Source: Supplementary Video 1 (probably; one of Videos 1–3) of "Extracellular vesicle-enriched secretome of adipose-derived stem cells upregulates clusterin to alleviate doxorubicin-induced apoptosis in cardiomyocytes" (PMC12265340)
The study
The authors test whether the secretome and extracellular vesicles (EVs) of mouse adipose-derived stem cells change how cultured cardiomyocytes respond to doxorubicin, a chemotherapy drug that is toxic to the heart. Most experiments use mouse HL-1 cells; this movie uses cardiomyocytes derived from human induced pluripotent stem cells.

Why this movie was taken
It is part of a functional test in human cells. Cells were plated on coated 96-well plates and kept for 8 days, then treated with 1 µM doxorubicin for 24 h; beating was recorded before and after treatment. The three videos show different treatment conditions, but the file does not say which condition this one is. Single panel, inverted phase-contrast microscope, 20× magnification, no fluorescent marker. Recordings were 10 s per well according to the methods; no clock or scale bar is visible, and many frames of the file are duplicates (about 71 distinct of 222).

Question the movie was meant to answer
Do the cells in this field contract spontaneously, and if so, how often, how regularly and where?

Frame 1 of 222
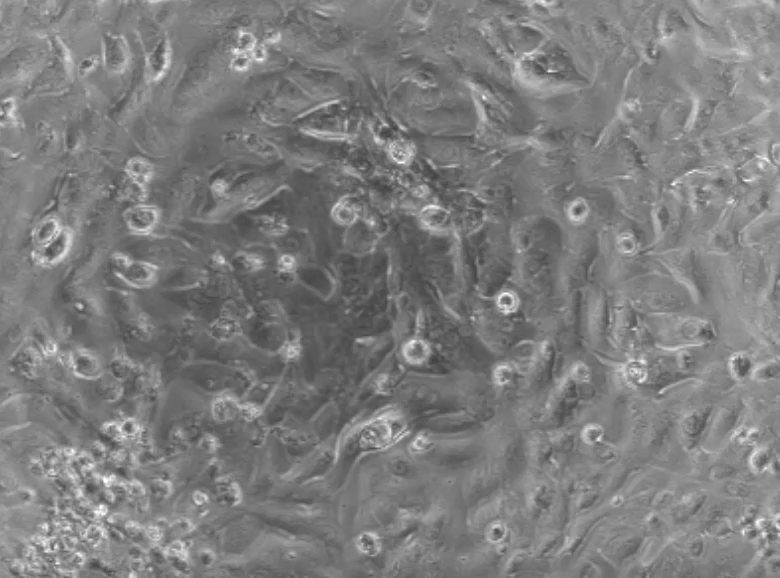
These human iPSC-derived cardiomyocytes form a thin adherent sheet that, if healthy, should beat without any outside stimulus. In such immature cells, pacemaker currents and spontaneous calcium release from the sarcoplasmic reticulum are known to bring the membrane to threshold; calcium entry then triggers further release, and myosin pulls on actin in the sarcomeres. Gap junctions pass the depolarization on, so a well-coupled sheet contracts as one, whereas a broken one beats in separate patches or not at all. Doxorubicin attacks this machinery by poisoning topoisomerase IIβ, damaging mitochondria and disturbing calcium handling, and the experiment asks whether stem-cell secretome or EVs preserve beating.

Here most of the field is still covered by flat, spread cells, some elongated, with borders that are hard to trace, so an attached and possibly connected layer remains. Scattered over it are rounded, refractile cells, and one dense cluster of granular, bright bodies sits on the layer near the edge of the field, with flat cells on both sides of it. These are probably detaching or dying cells and debris, but doxorubicin cannot be blamed: the treatment is unknown, and plating and long culture also leave dead cells. A single still cannot show contraction; repeated shortening and relaxation of the attached cells would.

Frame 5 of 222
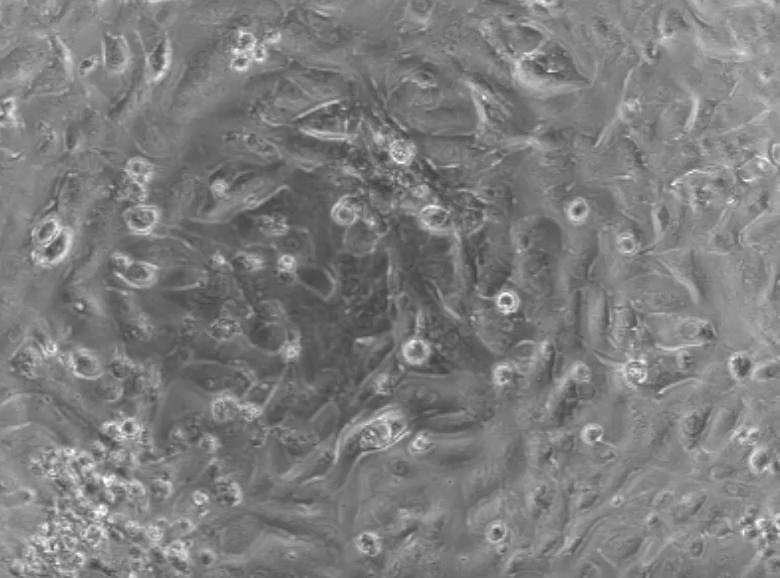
The attached sheet is at rest: the spread cells, long cell edges and rounded cells keep their places, and no contraction crosses the field. The only thing that moves is a dark body lying on the dense, granular strand beside a bright rounded cell, which slides about two-thirds of a rounded cell's width along the strand and turns paler. Its neighbours are neither pulled nor stretched, as they would be if myosin were shortening cells beneath it, so this is more likely a detached cell or debris drifting over the layer than a contractile patch.

If the file spans the 10 s recording, these frames cover about 0.2 s and contain only one new image. Human iPSC-derived cardiomyocytes commonly rest for longer than that between beats, so stillness here says little about whether the sheet beats.

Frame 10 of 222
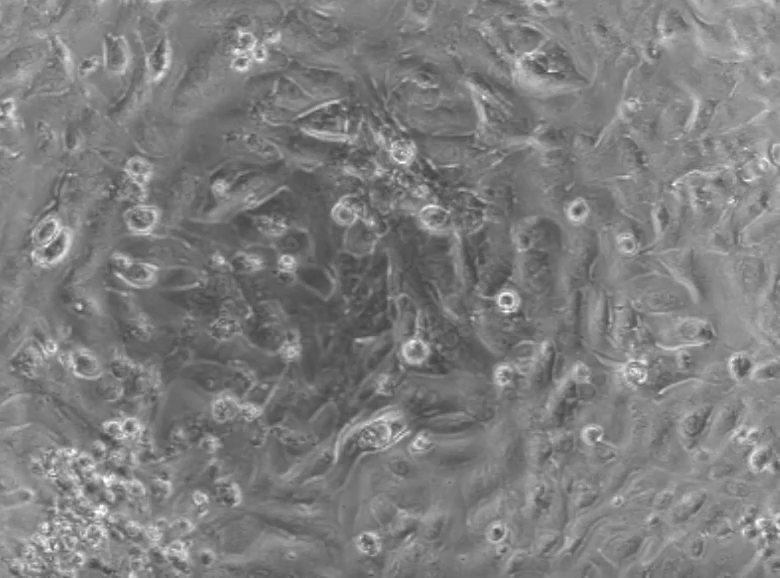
The sheet now shows the first sign of a contraction, and it is not confined to the strand. Cells over most of the field shift together in one image, by well under a hundredth of a rounded cell's width in most places and about a fiftieth beside the dense cluster. Neighbouring areas move in different directions while the field as a whole stays put, which is what cells shortening and tugging on one another would produce, and not what a knock to the plate would. A synchronous shift fits a coupled layer in which one depolarization reaches most cells within the roughly 0.2 s between images, if the file spans 10 s. The pull is probably small because the cells are flat and held to a stiff plate, so myosin builds tension with little shortening.

The paling in the granular strand is a separate matter: the loose body has moved on below the bright rounded cell and brightens the texture it covers. The cells must return to their places, and repeat the movement, before this counts as a beat.

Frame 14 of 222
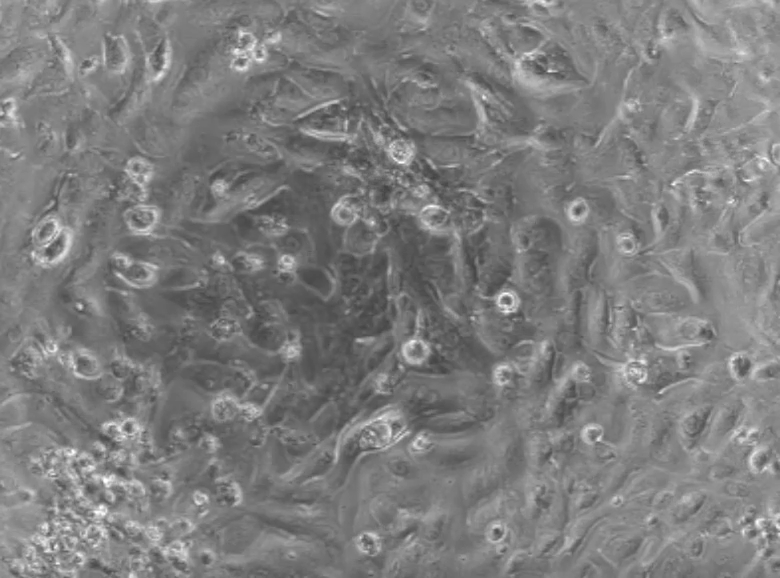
The sheet relaxes: nearly all the cells that shifted in the previous image move back along the same lines, and about nine-tenths of the displacement is gone within roughly 0.2 s, if the file spans 10 s. A movement across the field that reverses this fast is best read as a twitch, with calcium driving myosin and then being pumped back into the sarcoplasmic reticulum so that the stretched neighbours and attachments pull the cells back. In single human iPSC-derived cardiomyocytes the shortening and lengthening phases each last about 0.2 to 0.6 s (PMC3984432), so only one or two images per beat would be expected at this spacing.

The strand darkens again for another reason: the loose body has drifted past the bright rounded cell toward the cells below, so the change there is not itself a contraction. One out-and-back movement is a likely beat but not yet a rhythm.

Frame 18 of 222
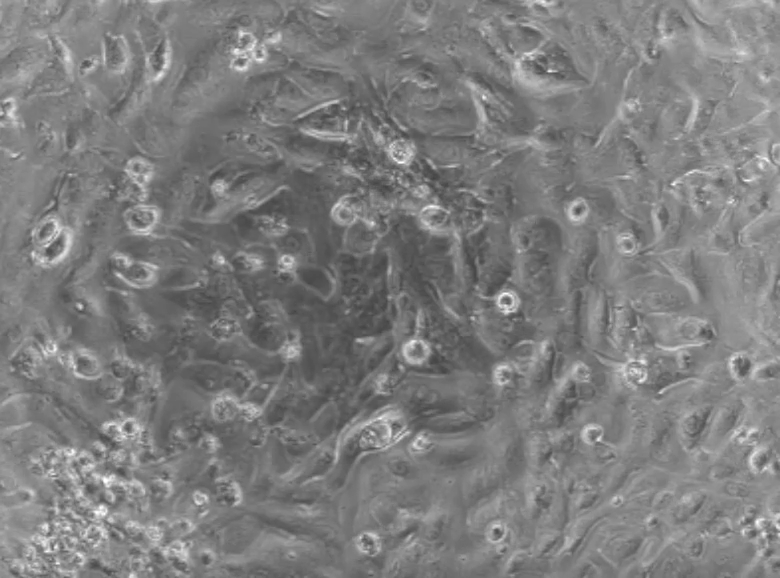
The sheet settles back to rest. The cells recover the last tenth or so of their displacement and then hold their positions, as expected when calcium has been pumped back into the sarcoplasmic reticulum and myosin has let go of actin, while pacemaker currents slowly bring the membrane back toward threshold. The return to nearly the same positions also shows that the attachments behave elastically and that no cell was torn loose by the pull.

The loose body is now over the rounded cells under the strand, still moving one way and at the same pace, and the strand it has left has a steady texture. The earlier paling and darkening there therefore marked its passage and not a shortened and a resting state. One likely beat has been seen, so its interval remains unknown.

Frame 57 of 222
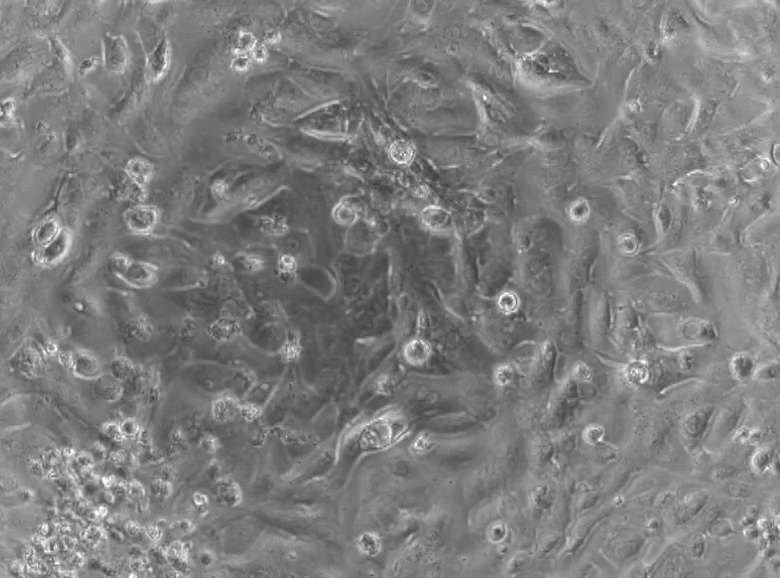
The sheet beats twice more, so it is spontaneously active. At about 1.2 to 1.4 s (frames 27–31), and again near 2.2 s (frame 49), if the file spans 10 s, cells across the field shift by up to a fortieth of a rounded cell's width and go back by the next image or two. Each area moves in the same direction as in the first twitch, as it should if the same cells shorten each time. With beats about 0.8 to 0.9 s apart, the rate is near 70 per minute.

The first of these beats was caught in two images and shows an order: cells beside the dense cluster move first, and the spiked rounded cell in the middle is drawn toward the granular patch in the next. This may reflect conduction across the layer or only slack taken up late under a rounded, loosely held cell.

The loose body meanwhile crosses the granular patch, giving the ring-like outline and sharpened wedge; these are not twitches. The sideways stretch and crisper texture at the end do not reverse and are an imaging change.

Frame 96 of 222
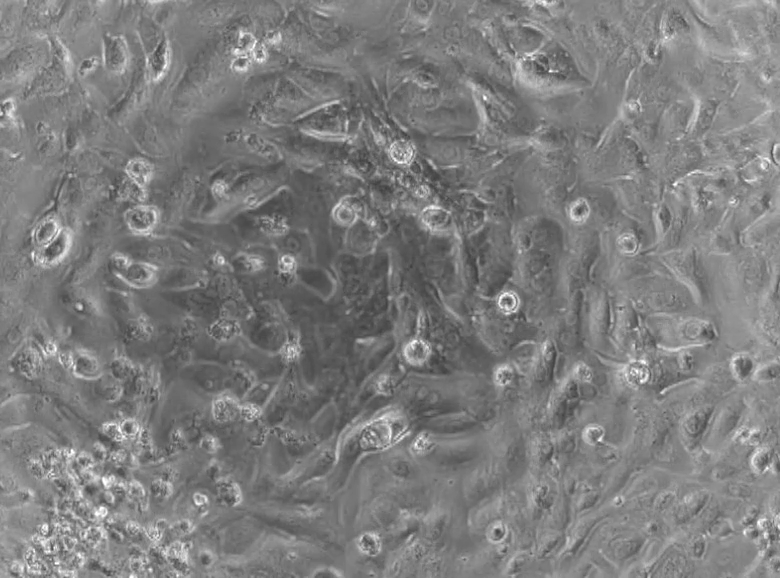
The sheet keeps beating, with clear contractions near 3.0 and 3.7 s (frames 68 and 83), if the file spans 10 s. Cells over most of the field are displaced for a single image and are back in place by the next, and the resting images between show almost no movement. The spiked rounded cell is pulled most, about one-thirtieth of its own width toward the granular patch; elsewhere neighbours draw together in some places and spread apart in others. Some cells therefore shorten while others, perhaps weaker or non-muscle, are stretched between them. The two beats displace the same places in the same directions, so excitation still reaches the same contractile cells each time.

A loose body, probably a detached cell or piece of debris, drifts through the medium above all this, from the tail of the bright spindle-shaped cell to the field's lower edge, continuing the path that began over the strand. It moves steadily one way, about two-thirds of a rounded cell's width per image, and the beats beneath do not alter its course, as expected for something carried by flow.

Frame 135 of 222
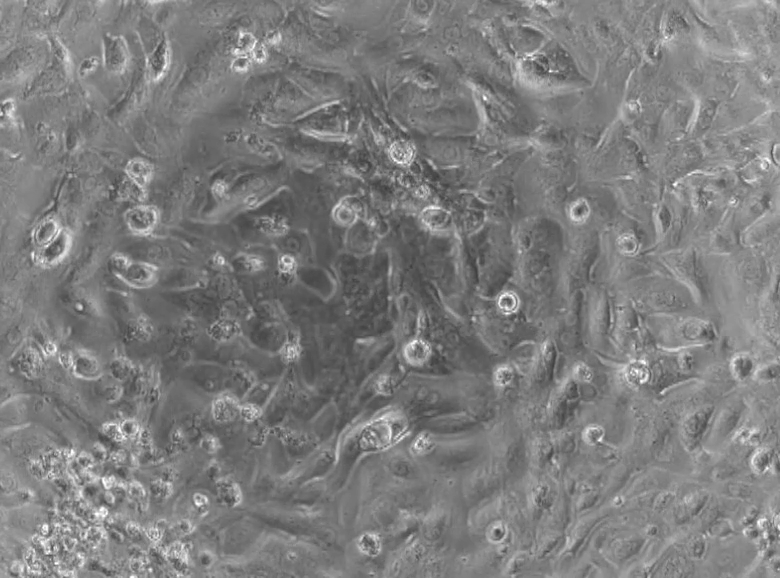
The sheet beats on, near 4.5 to 4.7 s (frames 101–105) and 5.5 s (frame 122), if the file spans 10 s, and lies still between. The first of these is again caught in two images and repeats the order seen before: cells beside the dense cluster and in the strand move first and are already returning while the spiked cell is still being pulled further. A repeated order suggests a real spread of contraction or a fixed mechanical lag. In other human iPSC-derived cardiomyocyte sheets, excitation crossed in one direction while shortening began at several sites (PMC7511828), so the order of movement need not trace the electrical path.

Another loose body, probably a detached cell or debris, drifts over the smooth, spread cells to the tip of the elongated cell with a visible nucleus, and others pass elsewhere in broadly the same direction. A current in the well probably carries them all. The cells they cross show no response of their own; their movements are the small ones shared by the beating sheet.

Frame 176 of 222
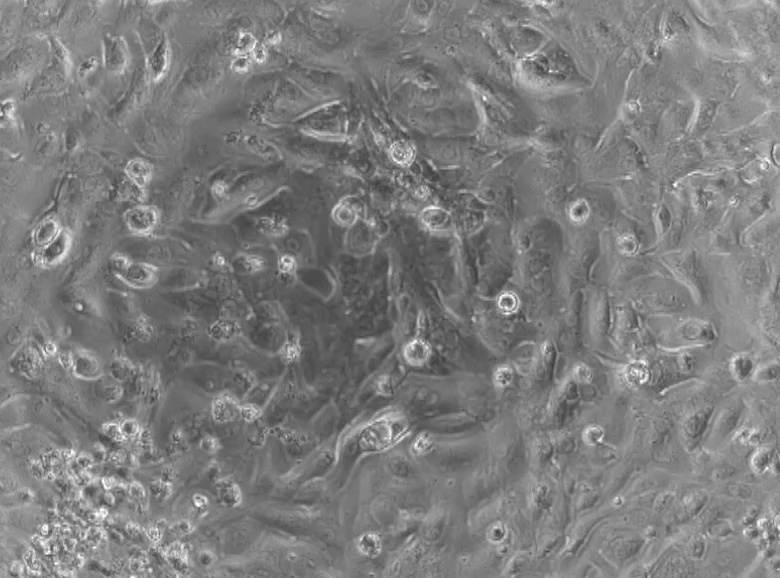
The sheet contracts twice more, near 6.3 and 7.0 s (frames 140 and 157), if the file spans 10 s. Each time most of the layer moves and has largely relaxed by the next image, about 0.2 s later, and the interval stays near 0.8 s. A pacemaker this steady implies that depolarization, calcium release and calcium removal are completing on every cycle, and the repeated pattern implies that the coupling between cells is holding. The movement is only about a hundredth of a rounded cell's width in most places and a fortieth at the spiked cell, which is why the long borders look fixed to the eye.

The small size says little about force, because flat cells on a stiff plate can pull hard and shorten little; few or poorly organized sarcomeres would look the same. The loose body has left the tip of the elongated cell, whose outline and nucleus are unchanged, and drifted on. The change of grain across the field at the very end comes without movement of the cells and is an imaging effect.

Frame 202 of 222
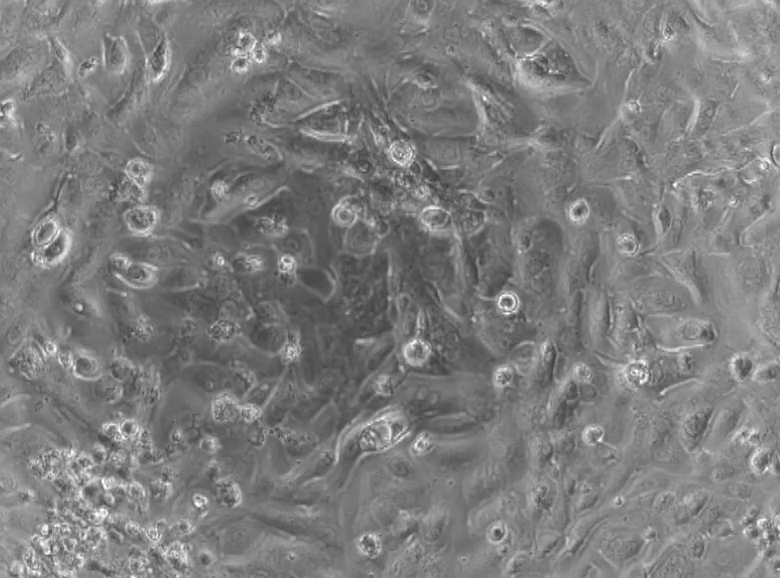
The sheet contracts near 8.0 and 8.8 s (frames 179 and 196), if the file spans 10 s, and relaxes by the next image each time. In the first of these the spiked cell is strongly displaced while cells beside the dense cluster hardly are; in the second both move. Because the cluster side led when earlier beats were caught twice, the first image was probably taken later in its beat, after that side had relaxed. The difference therefore fits sampling of one repeated sequence and need not mean that patches beat independently.

The rhythm shows no sign of slowing, dropping out or breaking into separate patches after nearly 9 s. Phase contrast reports movement only, so calcium imaging would be needed to show how excitation spreads, and a cardiac marker such as troponin to show which cells shorten and which are merely pulled.

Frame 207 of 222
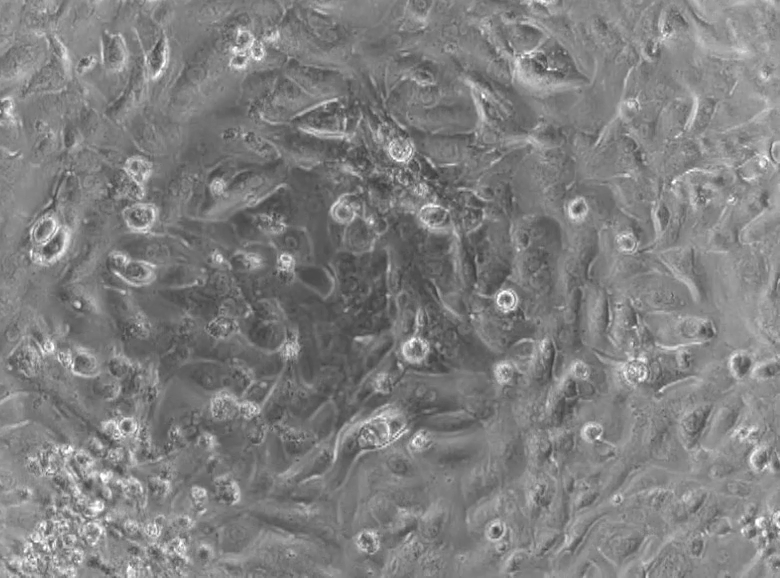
The plate or microscope is jolted between beats. In about 0.2 s, if the file spans 10 s, nearly all the cells step the same way together by about a twelfth of a rounded cell's width, including cells on opposite sides of the field, and the spacing between most of them hardly changes. The beats move neighbours in different directions and are smaller, so this shared step is not one of them; focus also seems to change, altering the grain in many cells.

The dense granular cluster changes more than that. Its bright bodies rearrange, and a small rounded cell beside it moves further than the larger granular cell next to it, which follows the sheet. These are probably loosely held, dying cells nudged by the jolt or by medium flow, whereas the attached layer stays firmly on the plate. A twitch beneath the cluster is less likely, since earlier beats left its arrangement unchanged.

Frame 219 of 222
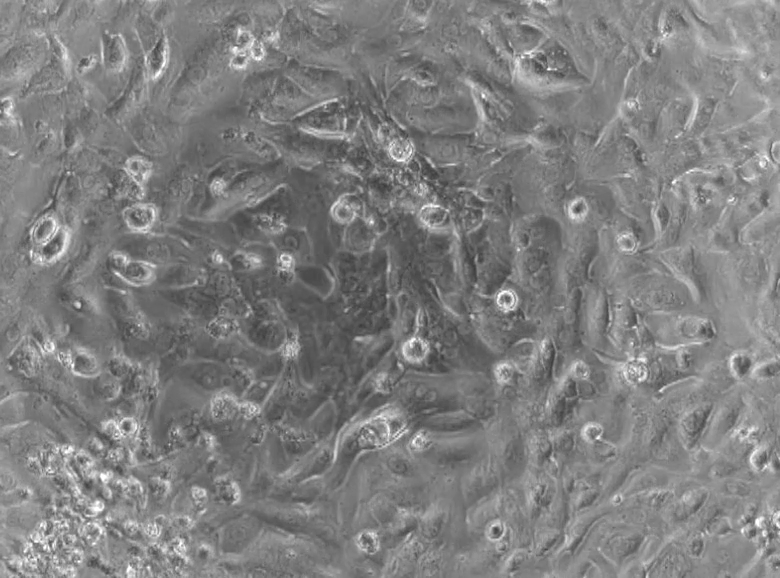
The sheet beats again after the jolt, near 9.5 s (frame 211) if the file spans 10 s, and relaxes by the next image. The cells move by the same amounts and in the same directions as before, about 0.7 s after the previous beat, so the knock neither uncoupled the layer nor stopped its pacemaker. The shared step itself does not reverse, and the dense cluster keeps its new arrangement, as expected if loosely held bodies were shifted while the attached cells stayed in place.

This field therefore contracts spontaneously: twelve beats in the recording, about 0.8 s apart and roughly 73 per minute, with no long pause. The movement is weak but involves most of the attached layer, strongest at the spiked cell and beside the cluster. Without the treatment or the matching recording made before it, neither doxorubicin damage nor protection can be inferred from this rate.

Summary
Human iPSC-derived cardiomyocytes beat because pacemaker currents and spontaneous calcium release bring the membrane to threshold. Calcium then drives myosin along actin, and gap junctions spread the excitation. Here the sheet stays attached, with rounded, refractile cells and a dense granular cluster on it, and it contracts spontaneously throughout.

The contractions are too small to see easily. For one or two images at a time, cells over most of the field shift by about a hundredth of a rounded cell's width, reaching one-thirtieth at the spiked cell, and then return. Neighbours move in different directions, and the same pattern repeats from beat to beat, while images between beats show almost no movement. This rules out compression and plate vibration as the main cause.

Two other events are not beats. Loose bodies drift overhead from the first frame to about frame 190, and one of them causes the changes in the strand and the central patch (frames 1–57). Near 9.3 s (frame 207), if the file spans 10 s, the whole field steps and does not return, as after a jolt; the next beat follows at frame 211.

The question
Yes, the cells contract. Twelve beats are seen, near frames 10, 29, 49, 68, 83, 103, 122, 140, 157, 179, 196 and 211. The mean interval is 18.3 frames, about 0.82 s or 73 beats per minute if the file spans 10 s. Intervals range from 15 to 22 frames, but new images come only about every four frames, so this scatter is no larger than the sampling allows: the rhythm is regular, with no long pause.

Most of the attached layer takes part. Movement is strongest at the spiked rounded cell and beside the dense cluster. In the two beats caught in two images, the cluster side moves first and the spiked cell later. This may be conduction or a mechanical lag; the images are too sparse to map a wave or to measure twitch speed. No drug effect can be inferred without the treatment or the earlier recording.

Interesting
The beats are regular but tiny. Flat cells on a stiff plate may build tension with little shortening, or many cells may be non-muscle or have poor sarcomeres; I am confident of the small movement, not of the cause. Measuring traction on a soft gel, then staining for troponin T, α-actinin, vimentin and connexin 43, would separate these.

The same areas move early and late in repeated beats. In other sheets, excitation crossed in one direction while shortening began at several sites (PMC7511828), so movement alone cannot locate the pacemaker; confidence is low. Fast calcium or voltage imaging with simultaneous motion recording would test it.

The dense cluster rearranges at the jolt while the beating layer holds, and loose bodies drift by in broadly one direction. Cells are probably detaching after death, or debris remains from culture; confidence is moderate for loose attachment and low for its cause. Annexin V and a membrane-impermeant dye, with counts before and after treatment, would show whether these bodies are dead cells and when they came loose.

